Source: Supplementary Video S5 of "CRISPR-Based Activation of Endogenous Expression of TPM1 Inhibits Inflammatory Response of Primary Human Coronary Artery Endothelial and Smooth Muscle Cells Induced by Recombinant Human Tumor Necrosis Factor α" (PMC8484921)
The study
The authors treat cultured endothelial cells with recombinant human TNFα, a proinflammatory cytokine, and examine F-actin, adhesion, cell-cell junctions and migration. They also test what altering expression of TPM1, a tropomyosin gene, does.

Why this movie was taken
It is the live time course of actin and focal adhesion sites under TNFα (100 ng/ml); no control is shown. Cells were transiently transduced with baculoviruses to express actin-GFP (actin) and talin-RFP (focal adhesion sites). The on-frame label gives actin-GFP in green and talin-RFP in red, so overlap looks yellow; the published caption states the opposite colours. Live fluorescence imaging on an inverted microscope, one main field with a white-framed inset at upper left that appears to be an enlarged view (not explained in the caption). One frame every 10 min for 18 h, starting 2 h after treatment; 108 frames. No scale bar or clock.

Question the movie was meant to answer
Do the organization of actin and the distribution of talin-marked adhesion sites change over time in TNFα-treated cells, and if so how?

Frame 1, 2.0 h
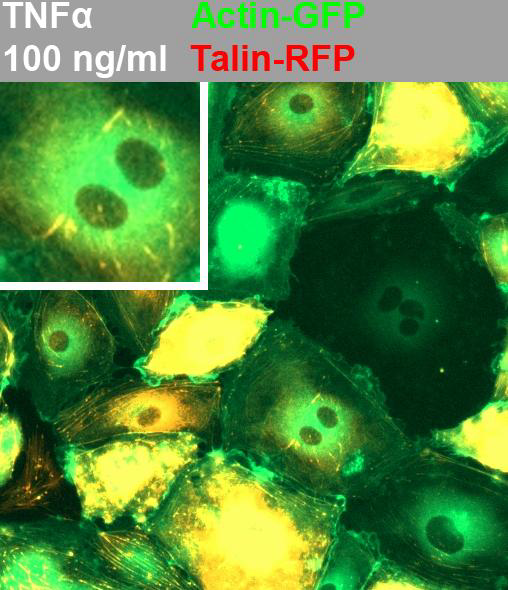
These primary coronary artery endothelial cells form a nearly continuous sheet, as they would in lining an artery, and each cell balances contractile actin against its neighbours and the substrate. Actin filaments bundled with myosin and tropomyosins make stress fibres. Talin links integrins to those fibres at focal adhesions, so talin-RFP streaks mark where a cell grips and pulls. In confluent umbilical vein endothelium, TNFα over about 20 h elongates cells and adds stress fibres, many ending at cell-cell junctions rather than focal adhesions (PMC2845098); this movie asks whether actin and adhesions reorganize here.

At 2 h the cells already differ. Many are broad and polygonal, with thin fibres near their margins and much diffuse actin-GFP around the nuclei, probably including unpolymerized actin. Yet an elongated talin-rich cell, a wedge-shaped cell and a small cell between saturated neighbours already hold parallel fibres with talin-marked ends. Actin-rich, talin-poor ruffles fringe several cells, suggesting active edges. In the binucleate cell that the inset enlarges, short streaks carrying both markers lie around the nuclei, consistent with adhesions coupled to actin beneath the cell body, with few long central cables. Expression varies greatly, and saturated cells hide their internal structure. Without an untreated or earlier frame, this is a starting point rather than proof of a TNFα effect.

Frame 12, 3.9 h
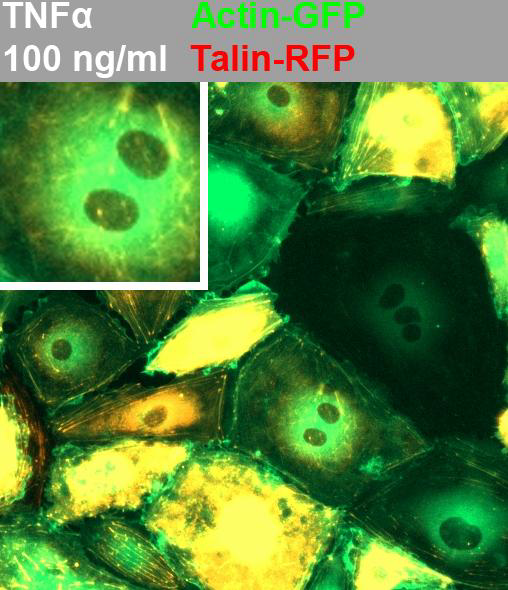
Cells at the edge of this sheet are contracting their margins or being squeezed by neighbours that stay motile. The mononucleate cell beside the saturated spindle-shaped cell draws in its thin actin-rich skirt, and by about 3.5 h straight actin bundles frame its margin. Dark clefts widen around it, fitting loosened contacts, though unlabelled or dim cells could occupy them. A dim, talin-rich cell nearby narrows from a triangle into a curved strip, starting between 2.7 and 3.0 h and thinnest near 3.9 h, and its crossing fibres become nearly parallel. Its saturated neighbour spreads against it over the same period, so crowding or overlap probably shapes it as much as its own tension; myosin pulling on bundles anchored at both ends could then align them.

In the enlarged binucleate cell, the short streaks below the nuclei disappear and longer, finer ones appear above and between them, so adhesions and attached actin are turning over rather than simply accumulating. The spindle-shaped cell's ruffles repeatedly extend and retract, showing that protrusion persists. Rho-driven contractility downstream of TNFα may contribute, but ordinary migration could also do this.

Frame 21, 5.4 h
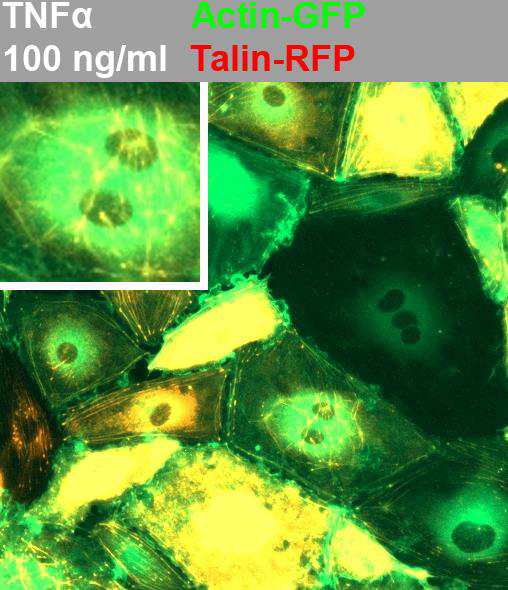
The enlarged binucleate cell is building a fibre network through its central region. From about 4.7 h, filaments carrying both markers cross the nuclear silhouettes, and by 5.4 h they form an angular mesh around and across both nuclei. Tension along fibres anchored at talin sites probably drives this bundling. The fibres could be ventral or part of a perinuclear actin cap; a focus shift could exaggerate their appearance, since streaks also emerge across the neighbouring mononucleate cell's nucleus.

Elsewhere, cells trade territory. The dim talin-rich strip broadens again between about 4.2 and 4.7 h, first where its saturated neighbour slides off its upper half; the neighbour then withdraws almost completely by 5.2 h, exposing parallel fibres and central talin foci. The strip's narrowing was therefore reversible, and followed its neighbour rather than lasting contraction. The elongated saturated cell below it loses its ragged skirt and becomes smoother and more tapered by 5.4 h. The spindle-shaped saturated cell's lower-tip ruffle fades while its opposite end ruffles, so protrusion persists alongside bundling. Without controls, TNFα's contribution remains open.

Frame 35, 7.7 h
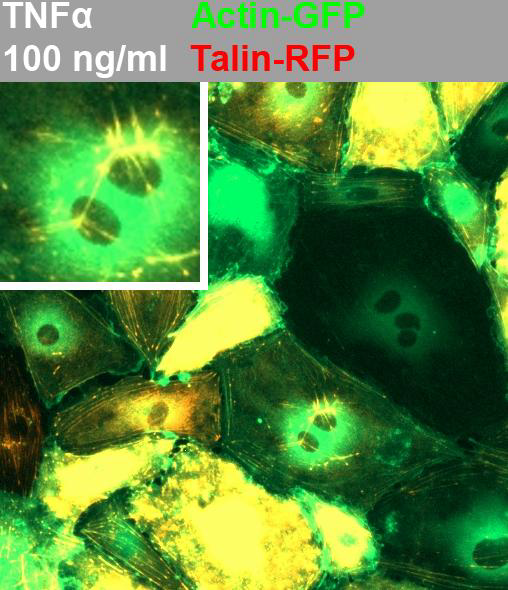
The enlarged binucleate cell is consolidating its central mesh into fewer, thicker bundles. Filaments gather into a node at the upper nucleus by 6.2 h, and a cable joins the two nuclei from about 6.5 h. By 7.4–7.7 h a bright arc caps the upper nucleus, with short spikes radiating outward, while many finer filaments have gone. Myosin pulling neighbouring filaments together, plus disassembly of slack ones, probably explains this. Both markers run along whole bundles, so some talin is probably bound to F-actin rather than marking adhesions; the spike ends are likelier anchors. The nuclear pair tilts slightly and the diffuse perinuclear actin becomes more compact, consistent with tension or with a focus change.

The small saturated cell at this cell's lower border retracts its tail by 6.5 h, then rounds up with a ruffled rim. A dark cleft opens between the elongated talin-rich cell (a different cell from the strip) and its mononucleate neighbour, whose facing margins keep curved bundles, suggesting weaker contact under tension. TNFα's share remains untested.

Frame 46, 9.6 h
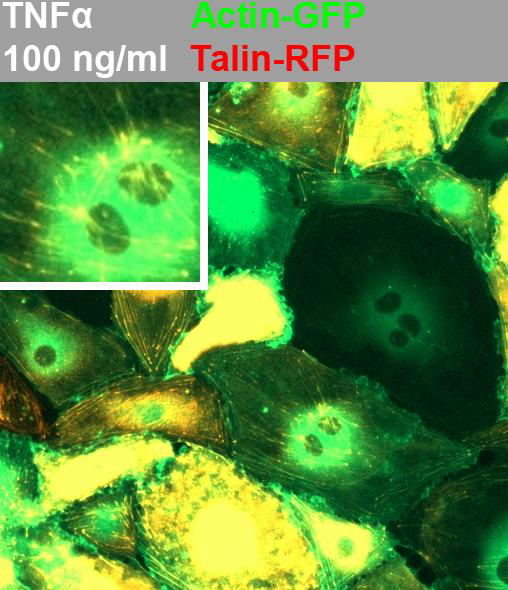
The enlarged binucleate cell is dismantling its central arc and redistributing actin into finer bundles. The node and its spikes weaken from about 8.4 h; by 9.6 h short filaments cross both nuclei and streaks carrying both markers fan outward on one side. The earlier consolidation was therefore a passing state, probably reflecting continual bundle assembly and release, although focus could contribute. From about 8.7 h this cell also pushes a ruffled margin toward the large trinucleate cell, so protrusion accompanies the remodelling.

Contacts are equally changeable. The cleft beside the elongated talin-rich cell closes, largely by 8.4–8.7 h, as its mononucleate neighbour extends into it, so that loosening was temporary. In TNFα-treated umbilical vein endothelium, gaps likewise cycle with actin-driven lamellipodia that reseal them (PMC12454053). Meanwhile the dim talin-rich strip retracts, and gaps open beside the saturated cell that had rounded up, by 9.2–9.6 h.

The elongated talin-rich cell's nucleus stops excluding actin-GFP from about 8.6–8.9 h but still excludes talin-RFP, and its neighbour's nucleus stays dark. Overlying cytoplasm should carry both markers, so actin entering this one nucleus is likelier than a field-wide focus shift.

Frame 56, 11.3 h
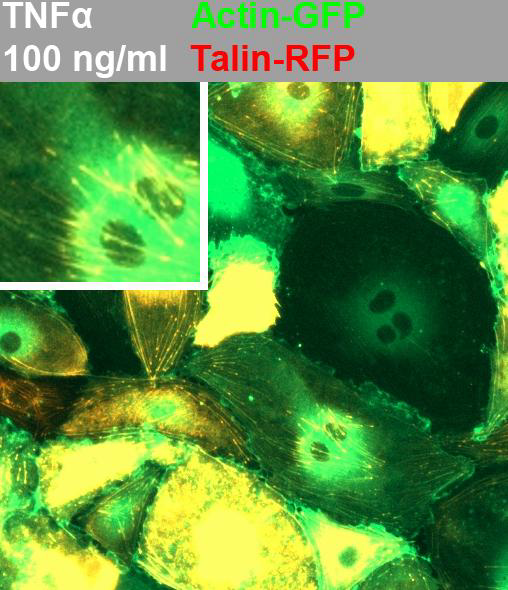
The enlarged binucleate cell is rebuilding its finer filaments into longer, straighter bundles that share one diagonal direction. From about 10.7 h, cables lengthen beside and across both nuclei, and by 11.3 h several end in brighter streaks carrying both markers, as expected if talin-linked anchors bear tension. One such talin plaque, at the far end of the longest bundle, can be followed from about 10.4 h. Bundling has thus returned with more alignment than the earlier node and arc, although focus may affect which filaments are visible.

The saturated spindle-shaped cell turns into a crawling cell with a front and a rear. Its tail withdraws, mostly by 10.7 h, while a broad actin-rich, talin-poor lamella spreads from the far margin, suggesting that Rac-type protrusion and rear contraction are coordinated.

Contacts keep turning over. The mononucleate cell retreats, with a smooth arc of actin along its margin by 10.7–11.3 h, widening the gap beside the wedge-shaped cell, whose long bundles persist. The dim talin-rich strip cell re-extends nearby, and the saturated cell that had rounded up extends into its earlier gaps. Remodelling continues without net sheet-wide loosening.

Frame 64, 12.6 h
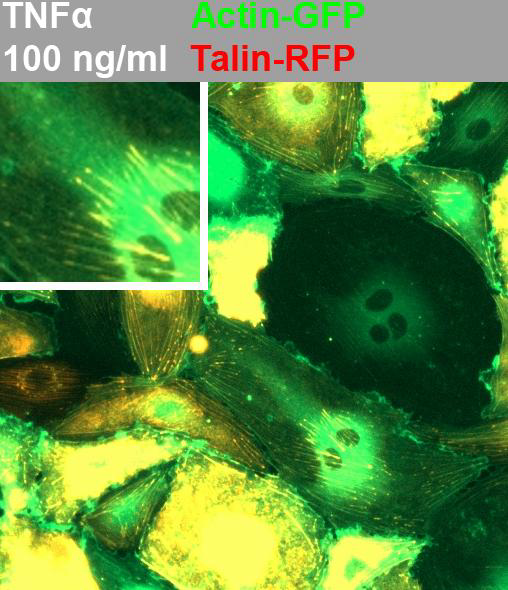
The saturated spindle-shaped cell continues moving away from its old rear but fails to retrieve all of its tail. A bulb forms at the tail by 11.9 h, its neck thins by 12.1 h, and by 12.3 h a round fragment carrying both markers is left behind. Strong adhesion that outlasts forward pulling probably broke the tail, as in other migrating cells; the cell keeps its actin-rich front, which argues against wholesale apoptosis. The fragment is roughly as wide as a nearby nucleus, much larger than typical migrasomes of 0.5–3 µm (PMC11473597), so a torn tail is the simpler reading. The enlarged binucleate cell's own margin, carrying short talin-tipped fibres, advances into the vacated space.

In that binucleate cell, both nuclei glide away from the fan of anchors. The fan's talin-bearing tips and the plaque at the far end of the long bundle stay nearly fixed, so the nuclei move relative to them. This favours ventral, substrate-anchored fibres over a perinuclear cap for at least these bundles, and more parallel fibres join the fan by 12.6 h. The mononucleate cell retreats further, so the cleft beside the wedge-shaped cell widens.

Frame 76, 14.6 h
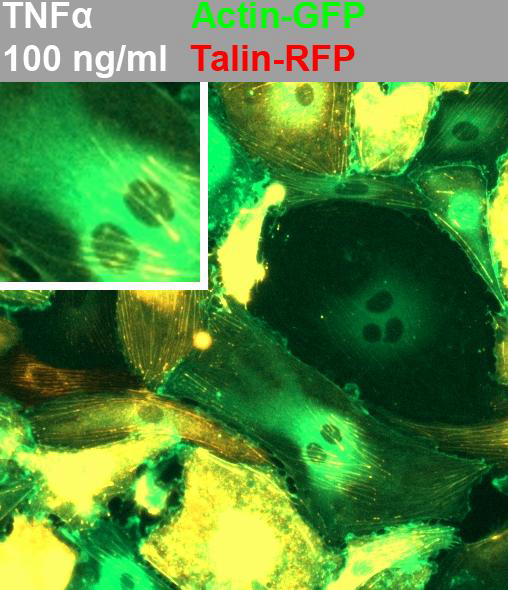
Two cells at separate places in the sheet abruptly lose their spread shape within the same ten minutes, after a period of gradual remodelling. Between about 14.4 and 14.6 h, the saturated spindle-derived cell that shed its tail loses roughly 40% of its area, shrinking toward a narrow body with a terminal bulb and thin retraction fibres, while a small fibre-filled cell wedged between saturated neighbours collapses into a compact body ringed by gaps. The coincidence hints at a shared trigger such as phototoxic or mechanical stress; contractility outpacing adhesion or apoptosis could also explain either collapse, and TNFα cannot be singled out. A space beyond the binucleate cell's far tip opened more gradually, from about 13.6 h, so loosening is now real but local.

The binucleate cell keeps its spread shape. Its nuclei reverse by about 13.3 h, gliding back toward the fan, while the plaque at the long bundle's inner end stays almost fixed, further supporting substrate-anchored fibres. The fan's outer talin-bearing streaks fade, consistent with adhesion disassembly. The curved (formerly elongated) talin-rich cell retains long parallel bundles, and from about 14.1 h its nucleus excludes actin-GFP again, so the nuclear signal lasted some five hours.

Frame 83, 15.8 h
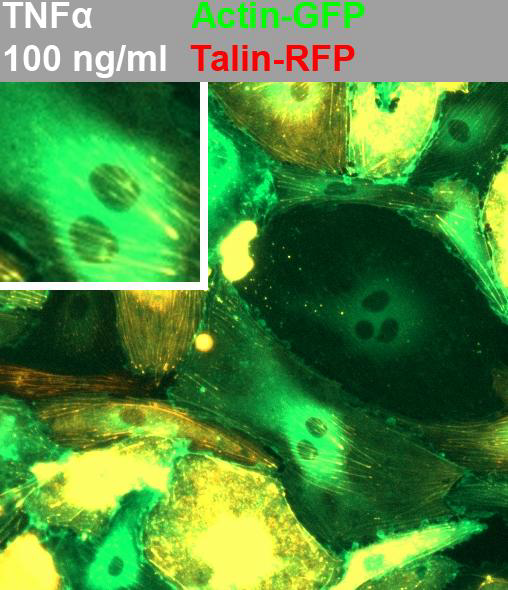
The sheet is repairing its gaps while two cells appear to be failing. The saturated cell that shed its tail keeps losing spread area: its arms and retraction fibres withdraw by about 15.1 h, and by 15.5–15.8 h it is a compact, smooth, bilobed body. From about 14.8 h, puncta carrying both markers appear at the adjoining edge of the trinucleate cell and then spread over it, perhaps torn adhesions, migrasome-like remnants of the retraction fibres, or engulfed debris. More than an hour of shrinkage without respreading makes death or detachment likelier than before, although mitotic rounding cannot be excluded without a DNA marker. The small collapsed cell has lost its fibres and rounds into a bright ball by about 15.1 h.

Neighbours close the gaps around that ball, largely by 15.1 h, through actin-rich extensions. A dim fibre-bearing cell enters the space beyond the binucleate cell's retracting tip, so the local loosening is again reversible.

In the binucleate cell, both nuclei keep gliding in the reversed direction, back over the ground where the first fan lay. The long bundle's talin plaque stays almost fixed, so it now trails behind them with a new set of parallel fibres on the side of the pointed tip.

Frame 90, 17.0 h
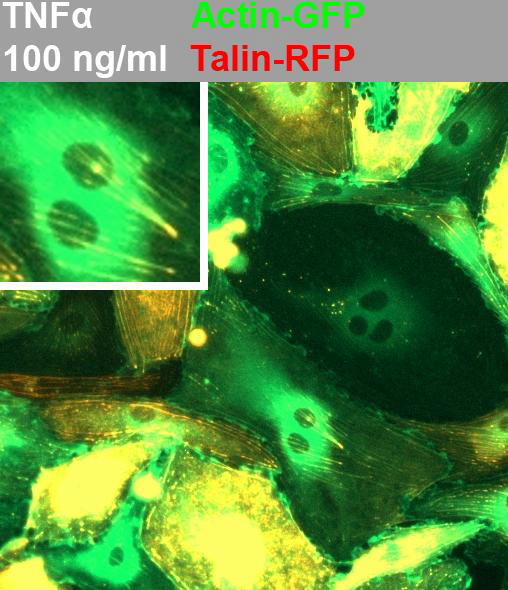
The enlarged binucleate cell is gathering its trailing fibres into fewer, stronger cables. The nuclei keep gliding away from them while the long bundle's talin plaque, the one followed since about 10.4 h, stays almost fixed and reaches its brightest, so the bundle lengthens to reach the upper nucleus. By 16.5 h a second cable from the lower nucleus stands clear, ending in its own long-lived talin-bright tip. This fits adhesions maturing under myosin tension as weaker fibres disassemble or merge. A focus carrying both markers appears over the upper nucleus by 16.8 h, perhaps a node where filaments converge.

The compact bilobed cell becomes lobed from about 16.6 h and extrudes a dimmer, actin-GFP-rich bleb by 16.8 h, which makes apoptosis likelier than mitotic rounding, though no death marker confirms it. In the trinucleate cell beside it, puncta carrying both markers move inward and gather near the nuclei by 16.6–17.0 h, as endosomes carrying engulfed material would. The ball left by the small collapsed cell re-emerges from its saturated neighbour's edge by 17.0 h, still round, which suggests a corpse. A ragged opening enlarges in the saturated cell at the top, so local retraction continues beside stable anchorage.

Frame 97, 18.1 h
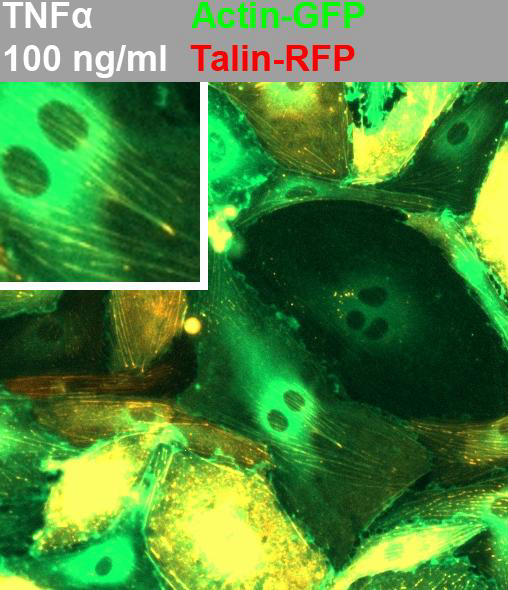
The enlarged binucleate cell is reversing its recent consolidation and spreading tension over many fine parallel fibres. The focus over the upper nucleus disappears by 17.3 h, so that node was transient. The thick cable thins from about 17.5 h and its talin-bright tip shrinks but barely moves, as expected if falling load lets an adhesion disassemble in place; the second cable's tip fades faster. The nuclei speed up, gliding about one nuclear length in this interval, and tilt as a pair. Their retreat takes the diffuse perinuclear actin with it, which probably unmasks some of the fibres rather than all being newly built.

The ball left by the small collapsed cell shrinks from 17.3 h and is gone by about 18 h, fitting a corpse that is engulfed or breaks up; simple detachment would more likely remove it all at once. The saturated cell beside it becomes ragged and draws inward, leaving puncta behind. The opening in the saturated cell at the top breaks through to its edge. The bleb-bearing lobed cell stays compact, still consistent with dying, as a neighbour's actin-rich lamella spreads toward it.

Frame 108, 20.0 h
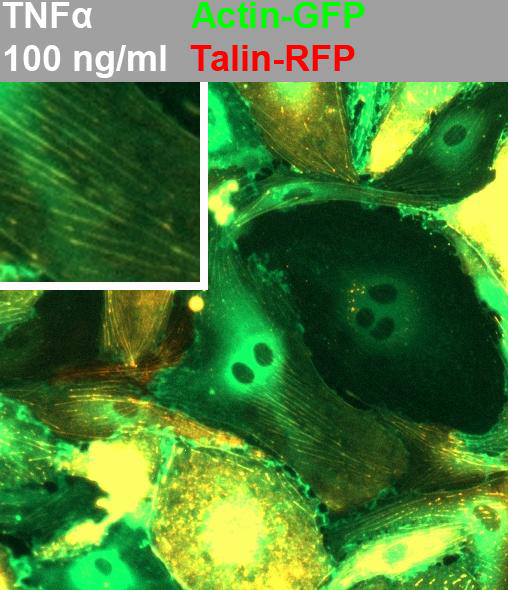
The enlarged binucleate cell is now migrating persistently as a whole. Its nuclei glide more than two nuclear lengths away from the trailing fibres in under two hours, its blunted rear keeps drawing in, and from about 19.3 h its ruffled front pushes between the wedge-shaped and curved talin-rich cells, over ground held by the dim talin-rich strip cell. Nuclear gliding has thus become part of migration, probably powered by rear contraction and frontal protrusion.

The long bundle's talin plaque dwindles almost in place to a faint focus, fitting adhesion disassembly that precedes rear release. It has lasted more than nine hours while shifting less than half a nuclear width. Fine parallel fibres carrying both markers stay behind as the nuclei depart, and by 20.0 h the nuclei no longer show crossing fibres, strengthening the case for ventral fibres, although focus could contribute.

The saturated cell near the curved cell narrows, opening a gap; another sends a ruffled front along the trinucleate cell's upper margin by 19.2 h. Across 18 h the binucleate cell gains long parallel fibres while adhesions turn over, but without a control TNFα's contribution remains unproven.

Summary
In this endothelial sheet, actin bundles anchored at talin-marked adhesions probably carry myosin tension, while actin-rich ruffles extend cell edges. At 2.0 h the enlarged binucleate cell has short perinuclear streaks and few central cables. Its fibres then form a mesh (5.4 h), gather into a node and arc over one nucleus (7.7 h), disperse by 9.6 h, and realign into diagonal bundles (11.3–12.6 h). Its nuclei first glide away from a talin-tipped fan, reverse by about 13.3 h, and then travel one way, so later fibres trail on the opposite side. By 20.0 h the cell has migrated, leaving long parallel fibres behind its nuclei.

Around it, gaps open and reseal. Two cells collapse together at about 14.6 h: a saturated one that had shed its tail (12.3 h) and later blebs (16.8 h), and a small fibre-filled one that becomes a ball and is gone by about 18 h. Both are probably dying. The sheet therefore remodels locally rather than uniformly retracting.

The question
Partly. Both actin and talin-marked sites reorganize, clearest in the binucleate cell: short scattered streaks (2.0 h), a node and arc (7.7 h), a talin-tipped fan (12.6 h), fibres on the opposite side (15.8 h), and long parallel fibres (20.0 h). Adhesions shift from scattered to aligned with bundle ends, but the change is intermittent and partly reversible. It is not uniform: the elongated talin-rich, wedge-shaped and small fibre-filled cells already hold parallel talin-tipped fibres at 2.0 h. Saturated cells cannot be judged, and talin along bundles is not necessarily adhesion. In confluent umbilical vein endothelium, TNFα-induced stress fibres end mainly at junctions rather than focal adhesions (PMC2845098), and gaps cycle with resealing lamellipodia (PMC12454053). Untreated cells in this study's phase-contrast migration movies also elongate and crawl, so motility alone is not a TNFα signature. Without an untreated control or pre-treatment frames here, the movie cannot attribute these changes to TNFα.

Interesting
First, puncta carrying both markers appear beside the collapsing saturated cell at about 14.8 h, move inward across the trinucleate cell, and cluster near its nuclei from 16.6 h. It may have taken up debris or migrasomes from retraction fibres and carried them inward along microtubules. I am confident of the clustering, less of uptake. Tetraspanin-4 and LAMP1 or pHrodo labelling, with dynein inhibition, would test this.

Second, one talin plaque in the binucleate cell lasts from about 10.4 h to 20.0 h, shifting less than half a nuclear width while the nuclei pass back over it and move on by more than four nuclear lengths. It brightens until about 17 h, then fades before the rear reaches it. It may guide or resist migration, or simply mark old ground. I am confident of its persistence, not its role. TIRF with paxillin and laser cutting of its bundle would test this.

Third, the trinucleate cell's nuclei rearrange from a row into a triangle, mostly by 11.3 h, although it shows few fibres. Microtubule motors may move them; weak expression could hide actin. I am confident of the movement only. SiR-tubulin imaging and nesprin or dynein knockdown would test this.

